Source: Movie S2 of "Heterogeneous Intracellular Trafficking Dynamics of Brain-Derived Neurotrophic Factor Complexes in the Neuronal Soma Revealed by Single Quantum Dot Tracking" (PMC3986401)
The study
The authors attach brain-derived neurotrophic factor (BDNF), the ligand of the TrkB receptor, to quantum dots (QDs), bright and photostable nanoparticles, and track single QD-BDNF complexes in living cultured rat nodose ganglion sensory neurons.

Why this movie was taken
It is one of several live recordings following individual complexes in the cell body after a brief QD-BDNF pulse (about 1 min) and washout; the trajectories shown in the paper come from 3–12 min after the pulse. Green is QD625-BDNF; blue is Alexa 488-WGA, which labels the plasma membrane. Both channels were acquired simultaneously by epifluorescence at 37°C, at one fixed plane near mid-height of the cell body, at 9 frames/s. QDs blink, so a spot can vanish briefly. The red line is the computed path of one tracked complex. The yellow box appears to mark the region of interest; whether it is enlarged in the movie is unsure. The printed clock runs from -2.271 to 209.345 s; its zero is not explained. Scale bar 5 µm.

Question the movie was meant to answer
Where is the tracked complex relative to the membrane, and how does its position and motion behave over time?

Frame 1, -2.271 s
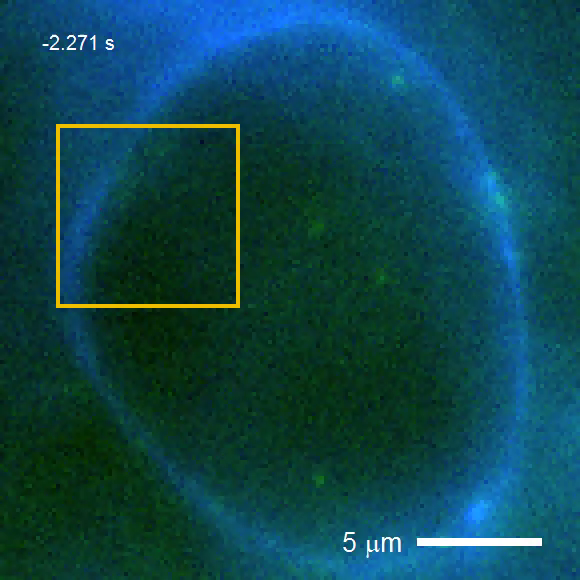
This rat nodose neuron, a sensory neuron of the vagus nerve, has recently been offered a brief pulse of BDNF carried on quantum dots. BDNF binds TrkB at the cell surface. In other neurons, the activated receptor-ligand complex diffuses in the membrane, can be held in small domains, and is then internalised into endosomes that keep signalling and may ride motors along microtubules. The experiment follows single complexes to ask which of these stages each one is in: surface-like wandering, confinement, or directed transport inside the cell.

WGA binds glycans on the plasma membrane and outlines a soma roughly 18 by 22 µm, cut near mid-height, so the rim is membrane seen edge-on and the region within it is mostly cytoplasm and nucleus. QD-BDNF is sparse: one patch coincides with the right flank membrane, one spot lies just inside the rim near the top, and a few fainter spots lie deeper. These last are probably internalised, though epifluorescence could also pick up complexes on the membrane above or below focus.

In the region of interest, on the left flank, only faint, diffuse QD signal lies along the inner membrane edge. No distinct complex stands out yet: it may be dark from blinking, out of focus, or not yet there.

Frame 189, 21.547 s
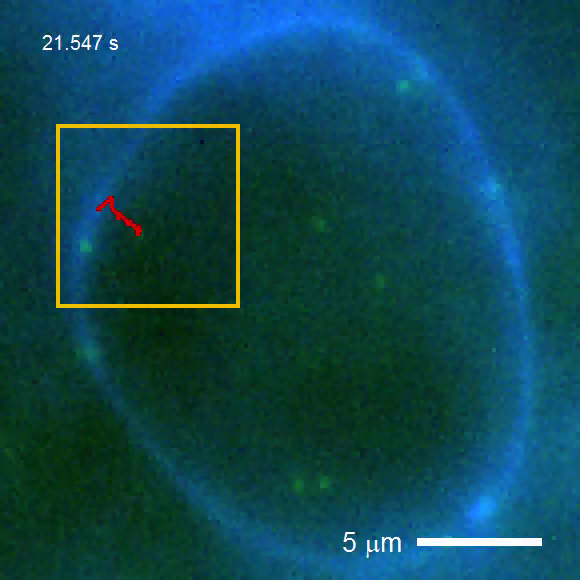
The tracked QD-BDNF complex is moving through the cytoplasm by the end of this interval, as expected if its receptor has been internalised, but its link to the membrane is less secure. The path starts at 0 s at a bright complex on the WGA rim, then has no point until 4.6 s, about 0.7 µm further on at the rim's inner edge, and none again from 6.1 to 8.4 s. Straight lines bridge both gaps. Meanwhile other complexes move quickly along this rim, and at 9.5–11 s one sits at the path's start while the tracked complex is already inside. The membrane complex seen at 0 s may therefore be a different one.

From 8.4 s a distinct complex lies about 1 µm inside the rim and advances roughly 1.2 µm inward at about 0.1 µm/s, almost stopping by 20–21.5 s some 2 µm inside. This slow creep fits an endosome crossing the cortex, perhaps with actin or brief motor engagement; uptake itself is not seen. Motion along out-of-focus membrane is less likely: on a rounded soma, membrane this far inside the rim would lie several micrometres from the focal plane.

The two deeper central complexes barely move, so QD-BDNF occupies several states at once.

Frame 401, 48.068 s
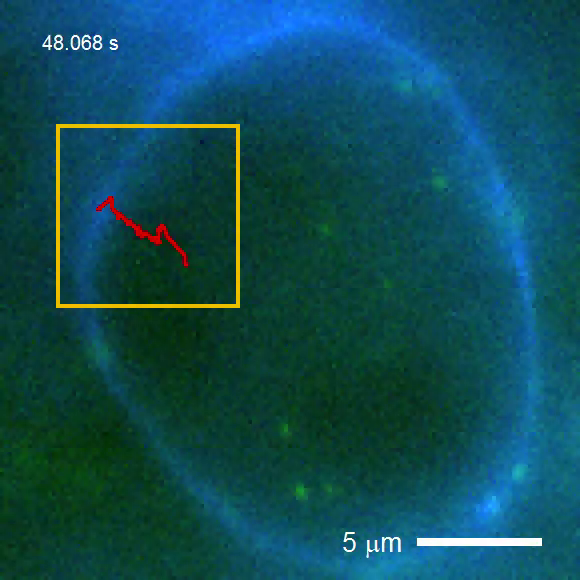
The tracked QD-BDNF complex travels deeper into the cytoplasm in a stop-and-go pattern, as expected of an endosome intermittently coupled to motors. It nearly stalls until about 30 s, advances roughly 0.5 µm by 34 s, then slows again. By 44 s it has sidestepped about 0.6 µm, before running about 1.9 µm inward between 45.3 and 47.9 s (roughly 0.7 µm/s), ending nearly 4 µm inside the WGA rim. The speed and brevity fit active phases of QD-BDNF in other sensory neuron cell bodies, about 1.1 µm/s for about 2 s (PMC9008462); there, dynein block stopped delivery along axons, but no motor is seen here. About 1 µm of the run bridges a 1.5 s gap, so part of its straightness is interpolated.

The deeper complexes shift by only about 0.3–0.4 µm, mostly with the cell, so drift cannot explain this journey.

Surface BDNF behaves differently. From about 33 s a complex leaves the lower right membrane patch, moves some 2 µm along the rim by 40 s, returns by 44 s and is out again by 48 s. If it is one complex, this reversal resembles lateral diffusion of surface-bound receptor, unlike the tracked complex's net inward progress.

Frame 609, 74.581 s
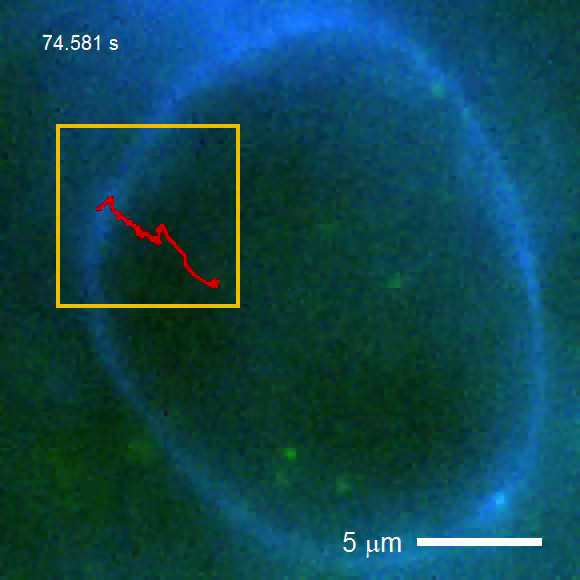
The tracked QD-BDNF complex makes one last fast run and then stops, as an endosome would if it came off its motors or became tethered. It pauses from about 48 to 50 s, then covers about 1.1 µm between 50.2 and 51.4 s (roughly 0.9 µm/s), curving smoothly as if following a bent track. This is within the range of motor-driven transport of BDNF endosomes. It is stationary from 51.4 s, about 5 µm inside the WGA rim, and until 75 s stays within roughly 0.3 µm. Free diffusion would be expected to spread further in this time, so it is probably held, perhaps by the cytoskeleton or another organelle; balanced opposing motors are also possible. The rim and a central complex shift by about 0.2–0.3 µm, so some of the residual motion may belong to the cell.

At the upper right rim, one complex leaves the upper group, moves about 1.8 µm along the membrane between 50 and 54 s, and then holds its new site to the end of the interval. This fits surface receptor diffusing and then being trapped. On the left rim, QD-BDNF appears at separate sites at 53 and 66 s; blinking prevents linking them as one complex.

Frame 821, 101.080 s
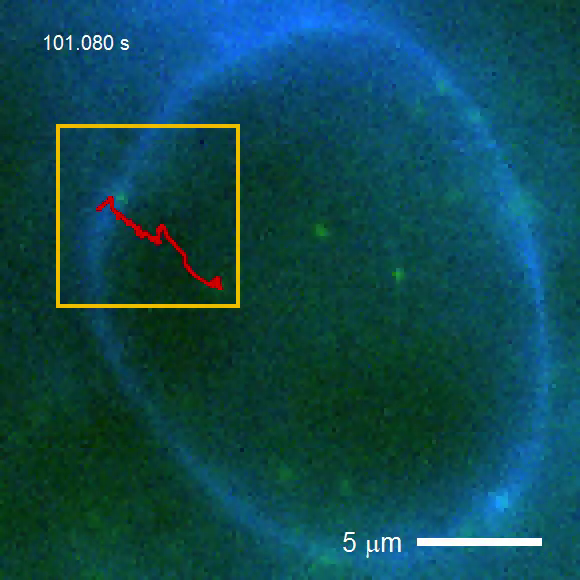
The tracked QD-BDNF complex stays parked in the deep cytoplasm, so the stop that began near 51 s is a sustained hold rather than a short pause between motor runs. QD signal surrounds the path's tip throughout, brightest from 76 to 90 s, so the complex itself is still there. It stays within a patch about 0.5 µm across, roughly 5 µm inside the WGA rim, apart from a step of about 0.25 µm near 99 s. A freely diffusing endosome would probably have spread over a micrometre or more by now, so tethering is likelier, perhaps to cytoskeleton or a perinuclear organelle, though neither is labelled.

The two central complexes do not move as one body. Between about 80 and 95 s the left one brightens and falls back by about 0.4 µm, while the right one keeps shifting slowly the other way with the soma. Each is held, but apparently by different local attachments.

By 101 s a separate complex lies at the left rim beside the path's start, so membrane-associated BDNF remains there while the tracked cargo stays inside.

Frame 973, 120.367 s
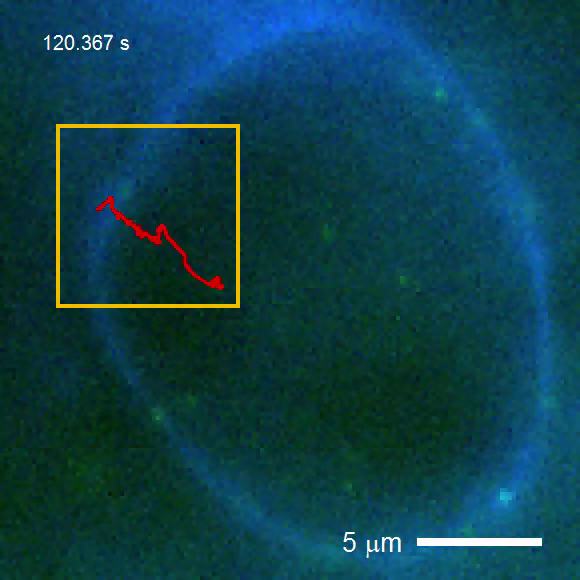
The tracked QD-BDNF complex remains held in the deep cytoplasm, so its parking has now lasted nearly 70 s, longer than the whole inward journey. QD signal continues around the path's tip, and the complex moves by less than about 0.2 µm, roughly 4.5–5 µm inside the WGA rim. This persistence favours an endosome docked on cytoskeleton or another organelle over a brief motor pause, though neither partner is labelled.

The two central complexes also stay put, each shifting only about 0.2–0.3 µm in nearly the same direction. That shared step probably reflects movement of the cell interior rather than transport.

At the membrane, BDNF is mobile. A complex leaves the base of the cell and moves about 3 µm along the rim toward the left flank between 111 and 117 s. Ahead of it, another moves about 2 µm the same way between 112 and 120 s, ending as a distinct complex on the lower left rim. Lateral diffusion of receptor is likely, though the shared direction could be chance or a drift of the membrane. On the left rim, the complex beside the path's start is lost by 102 s, and one appears 1.5–2.5 µm further up from 103.6 to 106 s, possibly the same.

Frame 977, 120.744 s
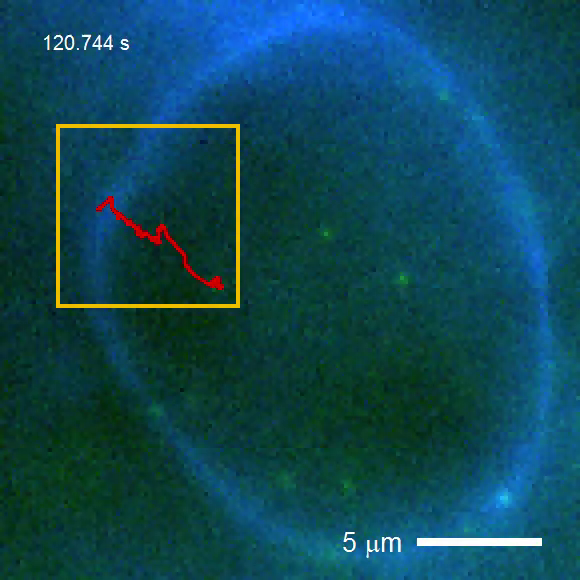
The tracked QD-BDNF complex shows no new movement over this 0.4 s: its path still ends in the same deep-cytoplasmic patch, where QD signal still fringes the drawn track. So short an interval adds almost nothing to the case for tethering, but it does show which signals are stable from moment to moment.

The two central complexes stay in place while both become brighter and more compact. QDs blink independently, so a shared brightening could be a small focus change, though chance blinking is also possible; either way it does not indicate new BDNF arriving.

The complex at the lower left rim is seen again within about 0.3 µm of its last position, dimmer but still on the WGA-labelled membrane, so it was not a one-frame flicker. That step is too small to separate lateral diffusion from localisation error. The lower right patch also holds its place, still consistent with local retention at the membrane.

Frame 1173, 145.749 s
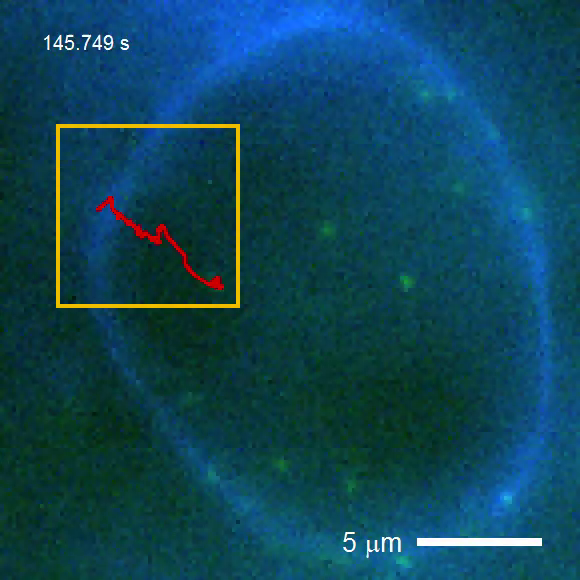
The tracked QD-BDNF complex is still held at its parking site. QD signal persists around the path's tip and small additions to the track continue until about 130 s, all within roughly 0.2 µm, so the hold has now lasted over 90 s. The rim and most interior complexes keep creeping with the soma, yet this complex does not follow them, so it is probably tied to something that drifts less.

Rim complexes show holding and release. On the upper right rim, the complex that arrested near 54 s holds until about 132 s, then moves roughly 2.5 µm along the membrane by 136.5 s, falls back about 1 µm and stops again. A trap lasting over a minute followed by free movement fits reversible confinement of surface receptor. On the lower left rim, one complex holds its site from about 130 s, makes an excursion of over 1 µm near 141 s and is back by 142 s. Its neighbour wanders back and forth by 1–2 µm, probably by lateral diffusion, though blinking leaves identities uncertain.

One basal complex shifts about 0.5 µm by 129 s and then stays put while its neighbour barely moves, suggesting a local step between holds. A faint complex about 2 µm inside the right flank persists, probably in an endosome.

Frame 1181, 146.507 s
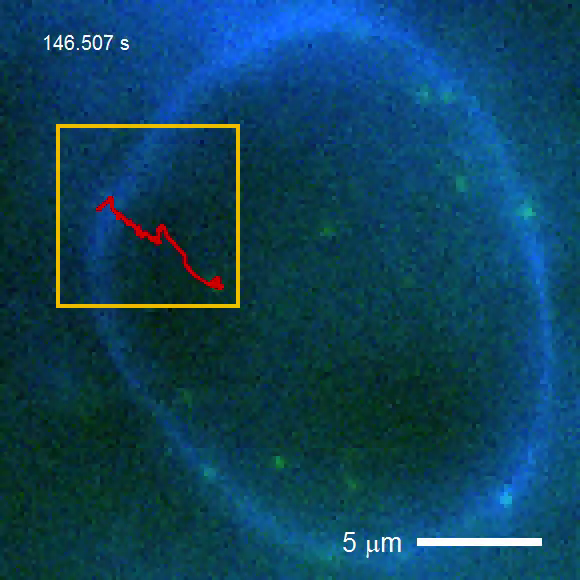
The QD-BDNF complexes mostly hold their places over this 0.8 s, and the main change is in which quantum dots are emitting. The right-hand central complex is bright at 146.1 s and essentially gone by 146.5 s. At the tracked complex's fastest inward speed, about 0.9 µm/s, an endosome would cover only about 0.35 µm in that time, so transport out of focus is unlikely. Blinking is the best explanation, and such an abrupt loss suggests that one or very few QDs were carried. Its central neighbour only dims, while a basal complex and the one inside the right flank sharpen, so a uniform loss of signal cannot explain it.

Near the upper rim, the inner of two complexes fades and returns within about 0.3 µm, consistent with a dark interval rather than release or uptake. The right-flank and lower rim complexes stay at the WGA-labelled membrane.

The tracked path is unchanged and QD signal still fringes its end, so that cargo remains parked.

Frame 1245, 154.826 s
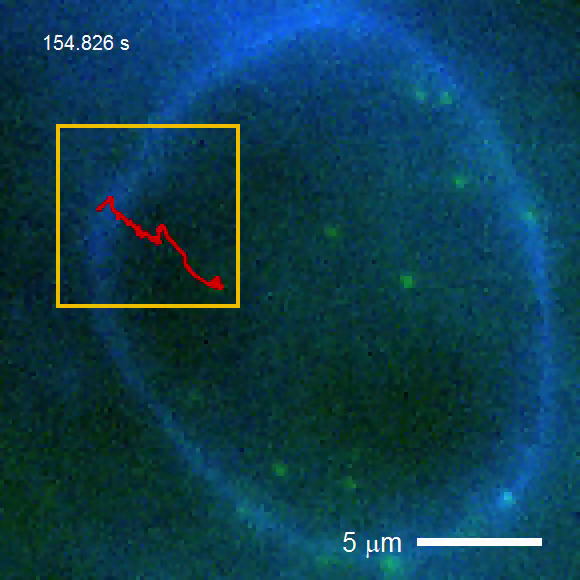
The central QD-BDNF complexes are blinking while staying held in place, which supports the dark-interval reading of the earlier blackout. The right-hand one is bright again by 146.8 s at about the position where it vanished. The left one drops out at 148.0 s and again between 150.7 and 152.2 s, each time reappearing within about 0.2 µm. Repeated returns to one spot suggest that each cargo is confined, probably in a tethered endosome, though membrane out of focus cannot be excluded.

The WGA-labelled membrane again looks more changeable. The lower left complex leaves its site from about 148 s, shifting roughly 1 µm along the rim toward the left flank by 149.5 s before becoming too faint to follow. Lateral diffusion of surface receptor is the likely cause. A brighter stretch of rim toward the base at 154.8 s coincides with a broad membrane feature visible throughout, so it is not evidence of a second mobile complex. By contrast, the upper-rim pair and the lower right patch barely move, as expected of locally retained receptor.

The tracked path is unchanged, with QD signal still fringing its end.

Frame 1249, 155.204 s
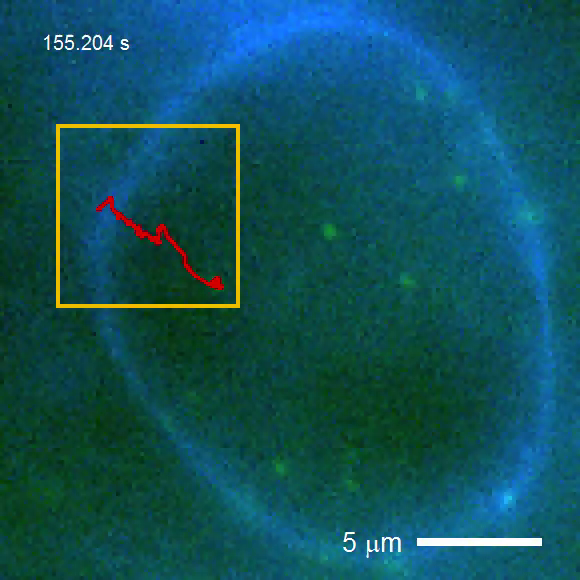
The QD-BDNF complexes stay where they were over this 0.4 s, and no transport step is visible. The two central complexes shift by only about 0.1 µm, within localisation error, yet the left one brightens while the right one dims. A focus change would probably affect both alike, so independent blinking of cargoes held in place is the likelier cause. The basal complexes and the one inside the right flank also hold position.

At the WGA-labelled membrane, the lower right patch persists, as expected of locally retained receptor. The outer of the upper-rim pair nearly fades, as does the spot at the base; blinking or the brighter background could explain both, so neither shows uptake or release.

WGA and background signal rise even outside the cell, so this is not a membrane response. The tracked path is unchanged, and QD signal still fringes its end.

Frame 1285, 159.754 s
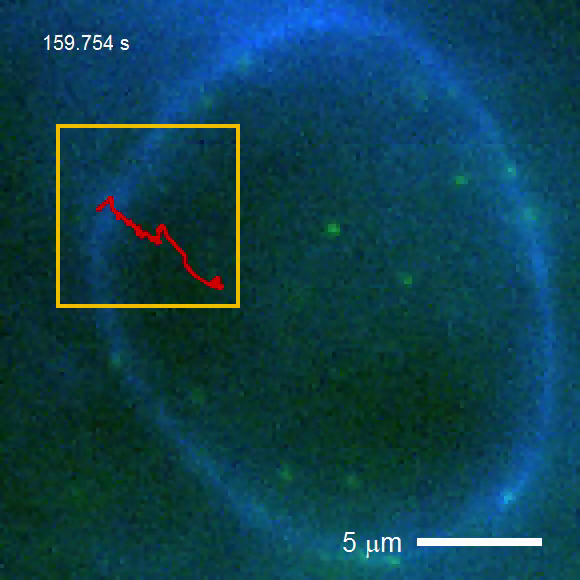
QD-BDNF at the membrane is the mobile population here, while complexes deep in the soma stay held. On the upper right WGA-labelled rim, a complex moves about 1.2 µm along the membrane between 156.0 and 158.2 s, toward the persistent flank patch, then stays within roughly 0.2 µm. A short excursion followed by arrest fits TrkB-bound ligand diffusing laterally and being transiently trapped, if this is one complex. Signals on the upper left rim appear at changing sites from 156.7 s, with late jumps over 1 µm in under a second; these may be fast diffusion or different complexes emerging from dark states.

The central complexes shift by only about 0.1 µm, as expected of tethered cargo. The outer upper-rim complex had reappeared in place by 156.0 s, supporting blinking rather than uptake. Both members of that pair fade again at 159.8 s, cause unknown.

The tracked path is unchanged, and QD signal around its end shows the complex is still parked there.

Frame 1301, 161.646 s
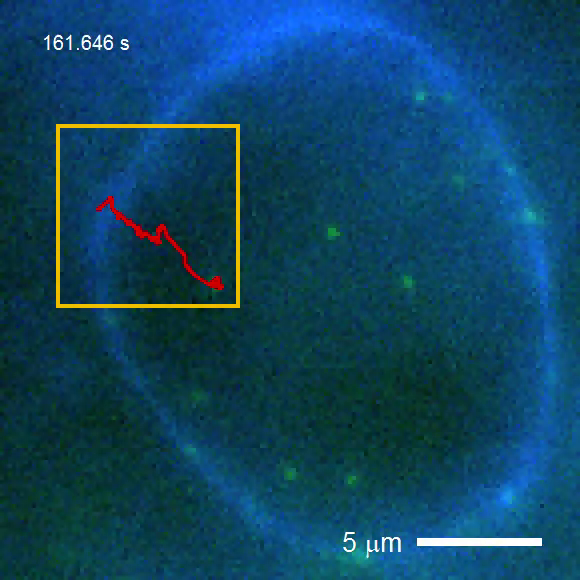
QD-BDNF complexes in the soma remain held over these 1.9 s, while emission at the WGA-labelled rim changes much faster than receptors are likely to move. The upper-rim pair does not return together: the outer complex shows at 160.1 s, neither is distinct at 160.5 s, and the inner one is back by 160.9 s within about 0.1 µm of its earlier position. That asynchrony makes independent blinking of retained complexes the likely cause of the earlier joint fading.

The complex that arrested on the upper right rim stays put, now for over 3 s, which strengthens the case for transient trapping beside the persistent flank patch.

On the lower left rim, one complex is lost after 160.1 s and another appears by 161.3 s, over 4 µm away. Membrane receptors typically diffuse too slowly for that, so these are probably different complexes. The upper left signals vanish too, leaving their earlier jumps unresolved.

The central complexes move by only about 0.15 µm or less, and the tracked path is unchanged.

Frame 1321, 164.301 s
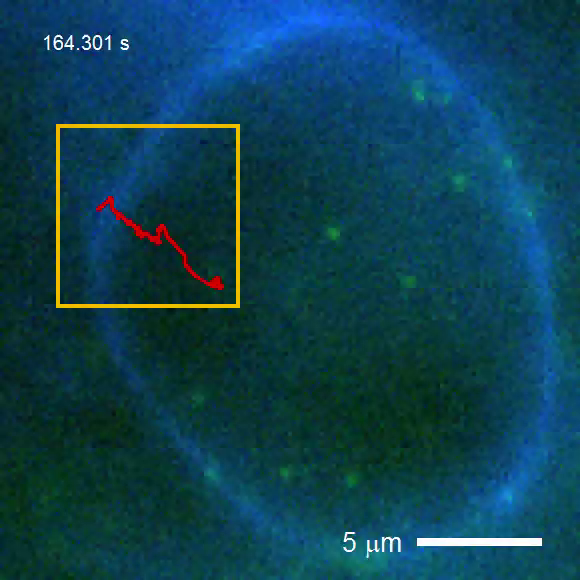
A QD-BDNF complex on the lower left rim wanders back and forth along the membrane, a further clear case of lateral diffusion of surface-bound receptor. It stays on the WGA rim throughout: it steps about 0.5 µm toward the base by 162.0 s, pauses until 162.8 s, advances another 1.2 µm by 163.5 s, then falls back about 0.4 µm and stops. Such a reversal fits diffusion better than directed transport. These few steps imply roughly 0.2–0.4 µm²/s, plausible for a membrane receptor, and support the earlier view that signals over 4 µm apart came from different complexes.

Higher on the left rim, another signal appears about 1.5 µm further along by 162.8 s, but it is too faint to follow securely.

On the upper right rim, the arrested complex fades and returns within about 0.3 µm, still consistent with trapping and blinking. The central complexes barely move, as expected of tethered cargo, and the tracked path is unchanged.

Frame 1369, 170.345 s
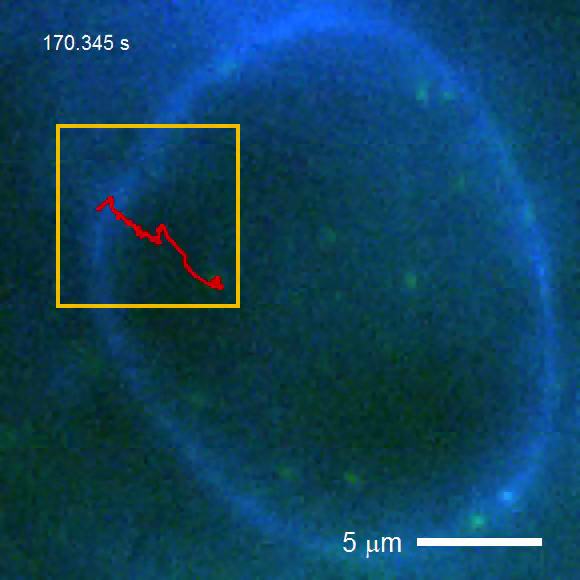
BDNF at the cell surface keeps moving along the membrane while complexes inside the soma stay held, as expected of diffusing receptor-ligand complexes and tethered cargo. The lower left complex continues its reversal, retracing about 1.2 µm along the WGA rim by 166.2 s and pausing before it is lost by 168.5 s, probably to blinking or focus. This strengthens the case for lateral diffusion. On the upper left rim, a signal shifts back and forth by roughly 0.5–1.6 µm between sightings, with no net direction; if one complex, it diffuses faster than the lower one.

A distinct complex appears by 170.3 s about 1.6 µm from the lower right patch. It could have emerged from darkness or diffused in. The patch itself is WGA-bright, so its persistence may partly reflect membrane structure rather than retained BDNF.

The left central and right-flank interior complexes dim in place, with no sign of transport. The tracked path is unchanged.

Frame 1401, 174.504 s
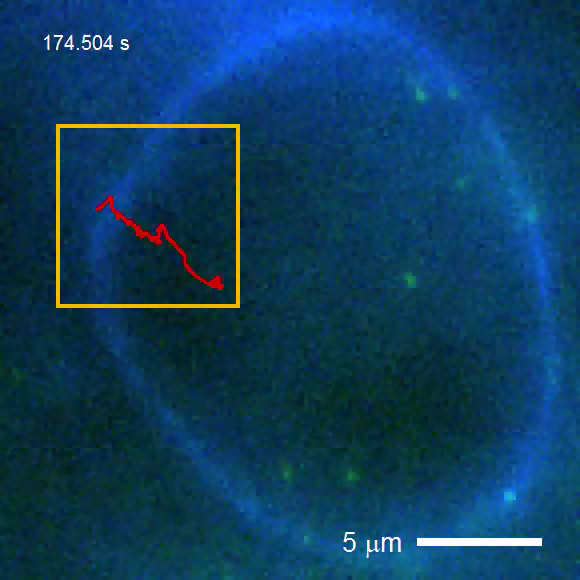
BDNF at the cell surface again alternates between short moves and holds, while complexes inside the soma blink in place. At the base of the cell, a complex appears by 171.1 s, shifts about 1.1 µm along the WGA rim by 172.2 s, then stays within roughly 0.2 µm until 174.5 s. If it is one complex, this is a second example of lateral diffusion followed by arrest, probably by transient trapping of TrkB. It is unlikely to be the complex lost near the lower right patch, which lay about 6 µm away less than a second earlier.

On the right rim, a complex brightens by 171.1 s and holds its site, again as expected of trapped receptor. A second signal appears about 3 µm along the membrane at 173.8 s while the first is still visible, so they are separate.

The left central complex goes dark at 172.2 s, returns in place by 173.0 s and is lost again by 174.5 s, which fits blinking of tethered cargo. The tracked path is unchanged.

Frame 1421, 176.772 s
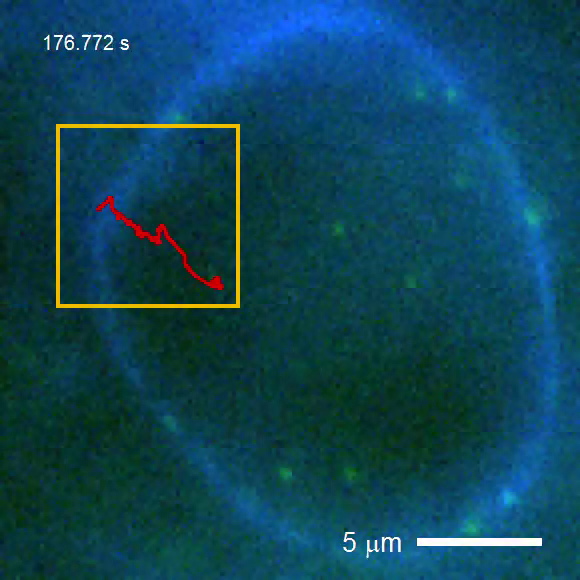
QD-BDNF deep in the soma keeps blinking in place, while complexes at the membrane reappear and mostly hold close to their sites. The right central complex goes dark at 174.9 s and is back by 175.3 s; its left neighbour brightens and dims repeatedly. The right-flank interior complex brightens until 175.6 s, then dims. None shows a clear transport step, so its earlier dimming was not loss of cargo; tethered endosomes remain the likeliest reading.

On the lower left rim, a complex appears by 175.6 s and stays within about 0.5 µm, probably receptor in a small domain. Near the lower right patch, another is seen intermittently from about 175 s, close to the 170 s sighting, so it may be the same complex returning from darkness.

A broad, out-of-focus QD signal outside the cell lasts from 175.3 to 175.6 s. It coexists with the lower left complex, so no binding from solution is shown. The tracked path is unchanged.

